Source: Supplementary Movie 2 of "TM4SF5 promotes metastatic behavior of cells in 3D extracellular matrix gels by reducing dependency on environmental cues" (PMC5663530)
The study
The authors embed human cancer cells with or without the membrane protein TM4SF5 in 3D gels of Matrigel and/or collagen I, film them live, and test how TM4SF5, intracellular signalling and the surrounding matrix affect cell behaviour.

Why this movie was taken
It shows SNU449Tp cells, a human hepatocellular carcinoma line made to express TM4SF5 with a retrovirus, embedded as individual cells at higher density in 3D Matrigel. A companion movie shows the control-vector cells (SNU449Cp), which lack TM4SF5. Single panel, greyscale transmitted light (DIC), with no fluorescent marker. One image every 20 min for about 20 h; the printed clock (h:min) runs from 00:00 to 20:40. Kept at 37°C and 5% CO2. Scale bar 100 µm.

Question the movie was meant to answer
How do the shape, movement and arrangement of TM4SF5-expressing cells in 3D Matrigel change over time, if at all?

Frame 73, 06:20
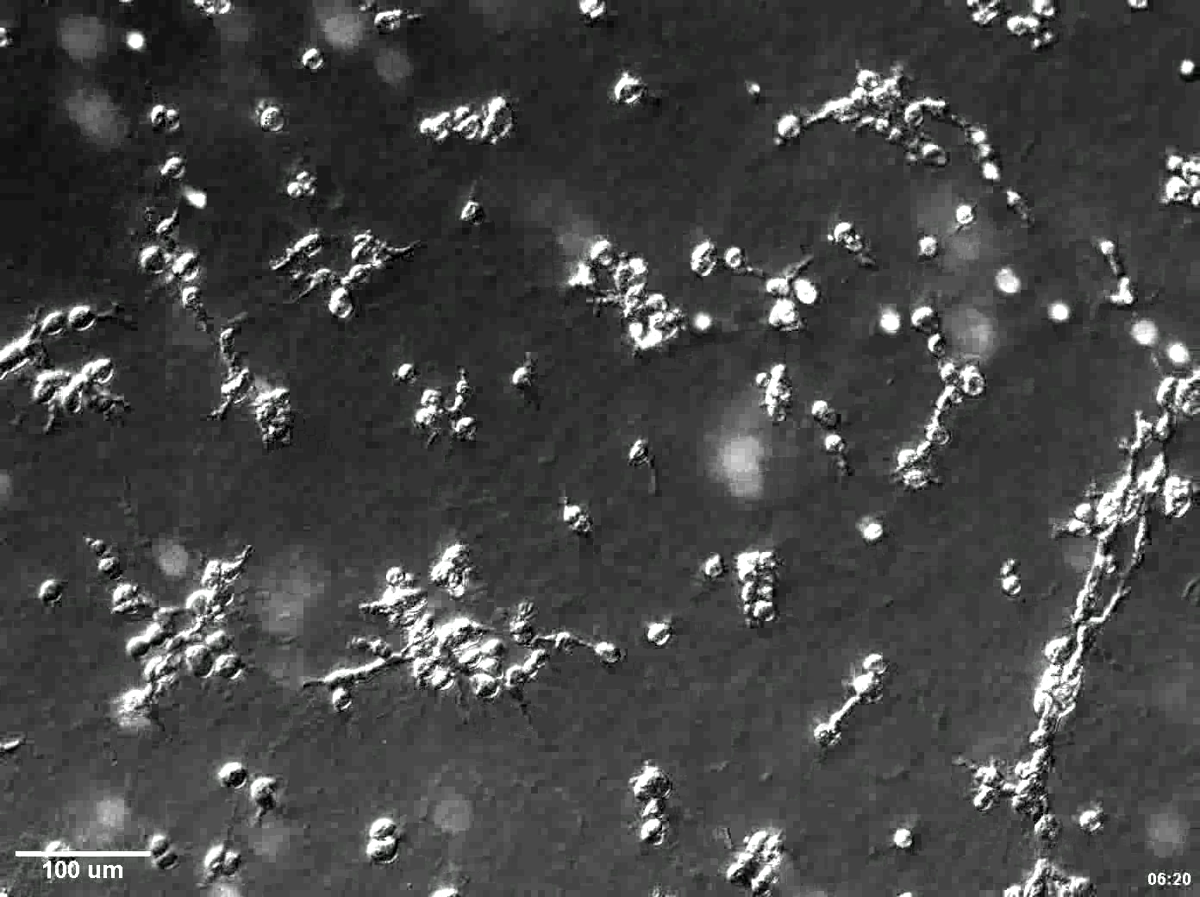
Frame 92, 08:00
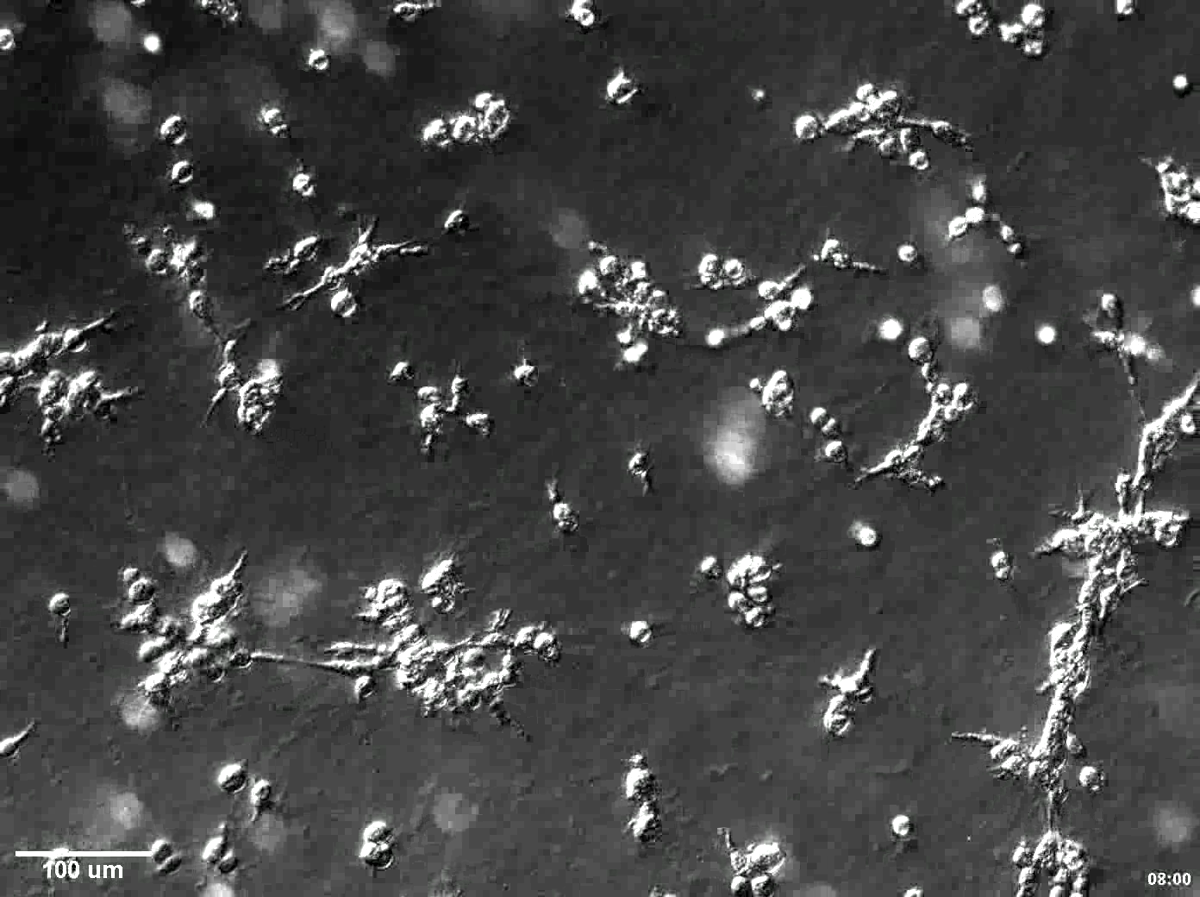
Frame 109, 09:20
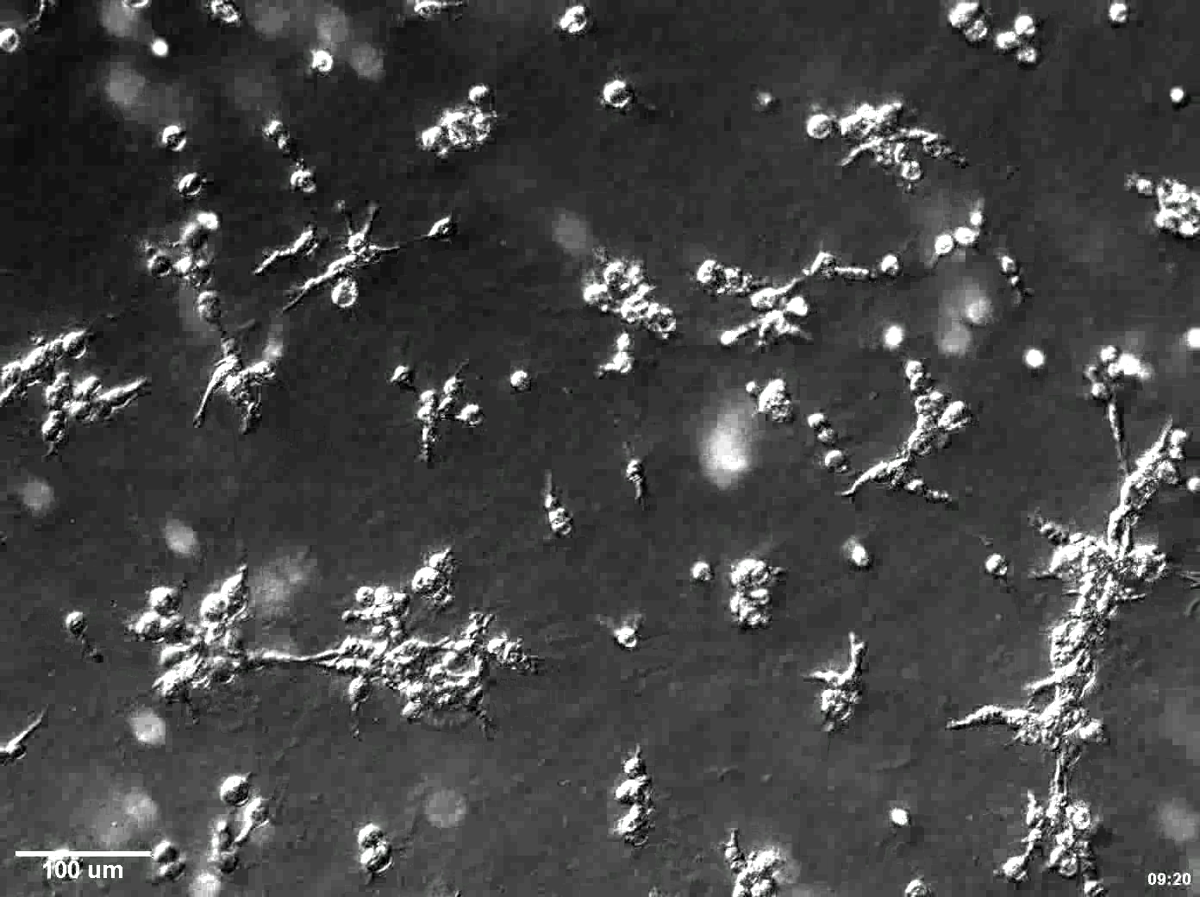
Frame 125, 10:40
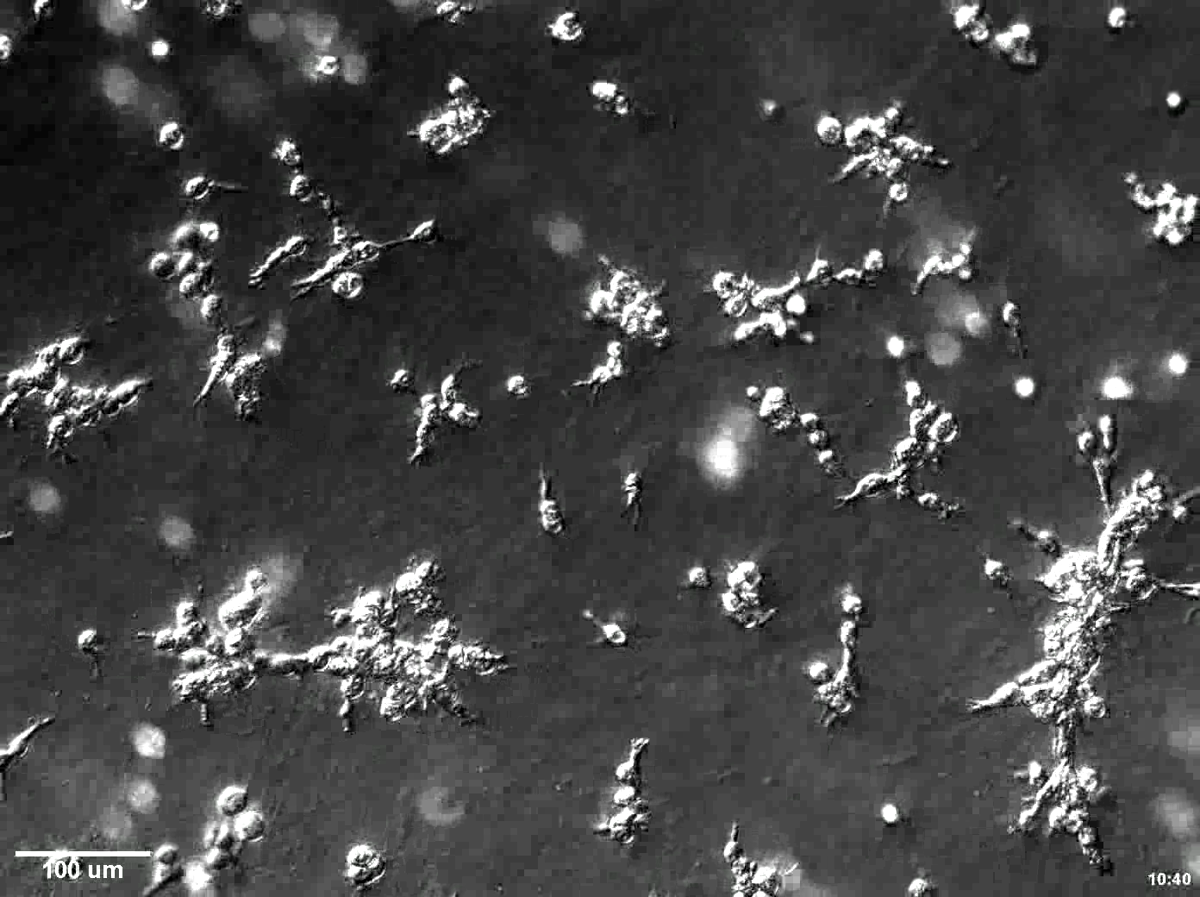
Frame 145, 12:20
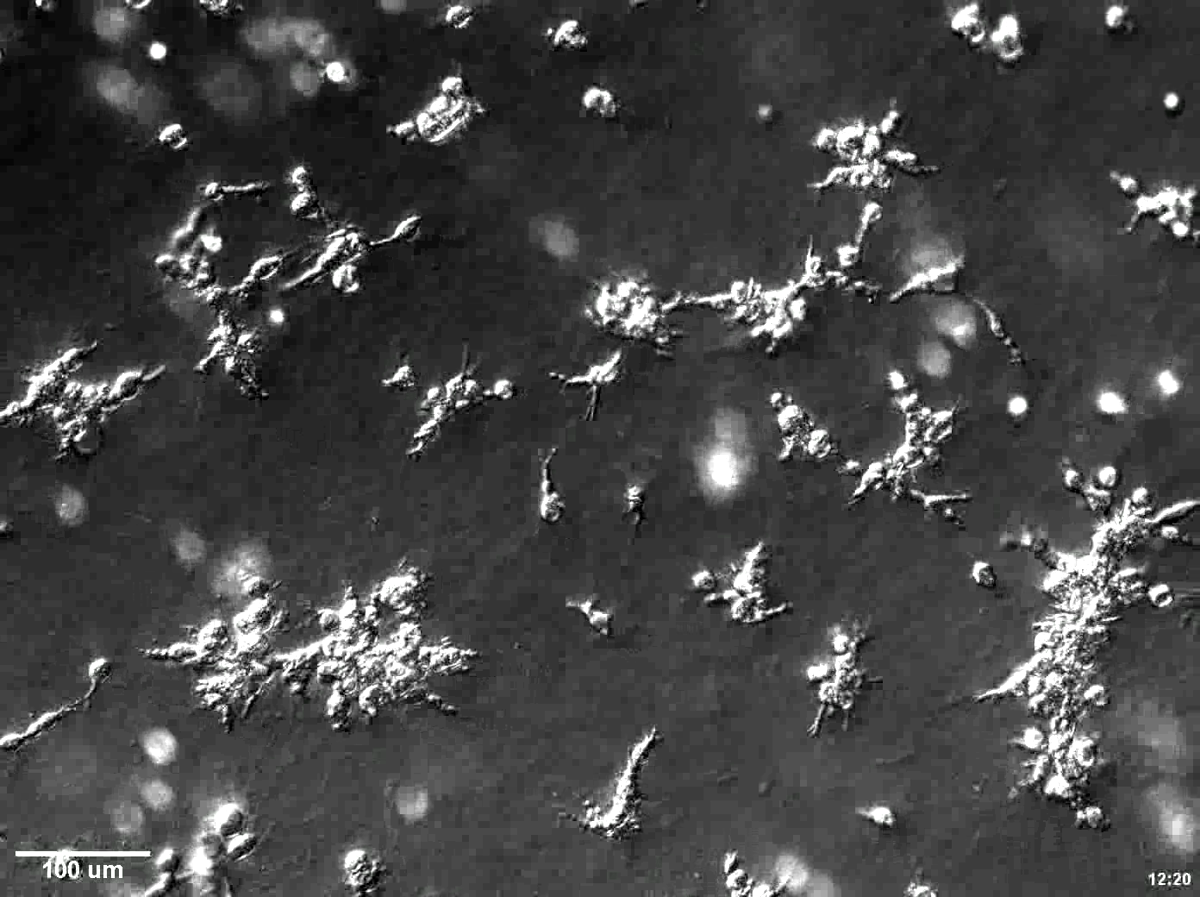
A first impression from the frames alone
Round cells without visible processes are carried tens of micrometres, unevenly, beside the contracting main cord. One bright round cell stays spherical yet moves by very roughly 60 µm (my estimate from the close-ups) between 06:20 and 10:40. It goes the same way as the retracting upper arm of the main cord, then nearly stops by about 12:20. Over the same hours a second bright round cell farther from the cord moves much less, and a large blurred cell near the central chain hardly moves, so uniform stage drift does not explain it. These cells may act as passive strain markers, showing that the aggregates pull the gel itself and not only each other. Note 1 used immobile round cells to argue against gel drift; this shows local gel movement may add to gathering. Slow amoeboid crawling or hidden thin processes could look the same.

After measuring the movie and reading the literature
Round bystander cells drift beside a shrinking cord
In a soft gel where liver cancer cells gather into a shrinking cord, one round cell with no visible arms moved about 60 micrometres in step with two round neighbours, and one small object that looks non-cellular also shifted downward, so the gel may be carrying the cells, although crawling was not ruled out.

The decisive tests, gel markers beside the cell, a z-stack and relaxation of tension, cannot be run on this file, and gel texture near the cell is destroyed by compression. What moves is seen; why it moves is inferred.

When TM4SF5-expressing liver cancer cells gather in soft Matrigel, they form cords that shorten. One round cell, A, followed through all 63 distinct images, moved 62 um between 06:20 and 10:40 on an almost straight path, reached about 16 um/h and slowed to about 6 um/h by 12:20. No process is visible, though it is defocused. Two separate round neighbours, C and E, moved in step with it (0.90 and 0.81); B lagged and H did not follow. The first reader's still cell, B, was late rather than still.

Stage drift does not explain this. Two streaks hardly moved, and velocity correlation between objects fell from 0.72 for close pairs to 0.03 beyond 300 um. Of 18 isolated objects, 15 moved further than any of 53 in the control without TM4SF5, where no cords form; three did not. Three other aggregating movies show weaker local coherence, but the single-cell event was not sought there.

One faint crescent with no visible cell body sat still for over three hours, moved 30 um downward and nearly stopped about 10:20. If it belongs to the gel, the gel moved. It is a single object at the frame edge, and it started before A sped up.

I give about 60% to carriage by contracting gel. Against it: movement does not decay with distance from the cord; A also moved left, not toward the cord arm on its right; two far cells still correlate with A at 0.45-0.56; and A's speed is close to the paper's migration speed. Crawling, a hidden tether, or sliding of the dilute upper gel described in Methods remain possible.

The paper already reports the general point: microbeads move more around TM4SF5 cells, read as massive matrix deformation (Fig 3B). Yet beads in the control also moved about 85 um while round control cells hardly moved, so beads and cells are not interchangeable. Endothelial cells recruit Matrigel in the same way. What is left as new is small: three round cells here that appear to ride such deformation. Figs 2, 4, 5, 6 and the supplementary figure pages were not viewed.

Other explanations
1) Slow active (amoeboid or directed) migration, about 18%: for, A's 9-16 um/h is like the paper's Tp speed of about 10 um/h (Fig 1B), and cells heading for one aggregate would also correlate; against, no visible process, 2 neighbours in step, the crescent moves too. 2) Hidden thin tethers, about 10%: for, tethering is plain in other cells, such as the pair joined to the cord and G at the star-shaped aggregate, and DIC of a defocused cell could miss a thread; against, none seen at A. 3) Sliding, settling or convection of the dilute 10% upper gel over the solid one (on-top culture), about 10%: passive, but not from traction; nothing here excludes it. 4) Stage or focus drift as the main cause, about 2%: against, near-still streaks, unequal displacements and no correlation beyond 300 um.

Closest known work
PMC5663530 (source, opened): nearest; same cells, bead assay shows gel deformation toward TM4SF5 cells; does not treat bystander cells as passive in the passages read. PMC6327038 (opened): endothelial cells on Matrigel with embedded microspheres recruit and permanently deform the gel while networks assemble, little in crosslinked gel; same mechanism, different cells, beads rather than round cells. What is left as new: only the description, for A with C and E, of round process-free cells moving with such deformation. PMC6478854 (abstract only): contracting fibroblasts deform collagen and macrophages actively migrate to the source; the active rival. PMC7192581 (abstract only): spheroid contractility from collagen deformation. PMC3972096 (opened by search words): only an unrelated Methods passage returned.

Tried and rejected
Gel-texture correlation near A: peaks sat at zero lag from codec block copying, unusable. Small-dot tracking: 192 short tracks, mostly compression specks, directions mixed, not used for or against. Arm-tip tracking hopped onto neighbours or static background, so no cord-to-A lag is claimed. Cord outline: merges with nearby chains, top edge jumps, not used for timing. First G seed slipped onto the aggregate. Third streak seed landed on an aggregate. Seed D lost and F tracked for two images only by the centroid tracker. First linking script failed and was fixed.

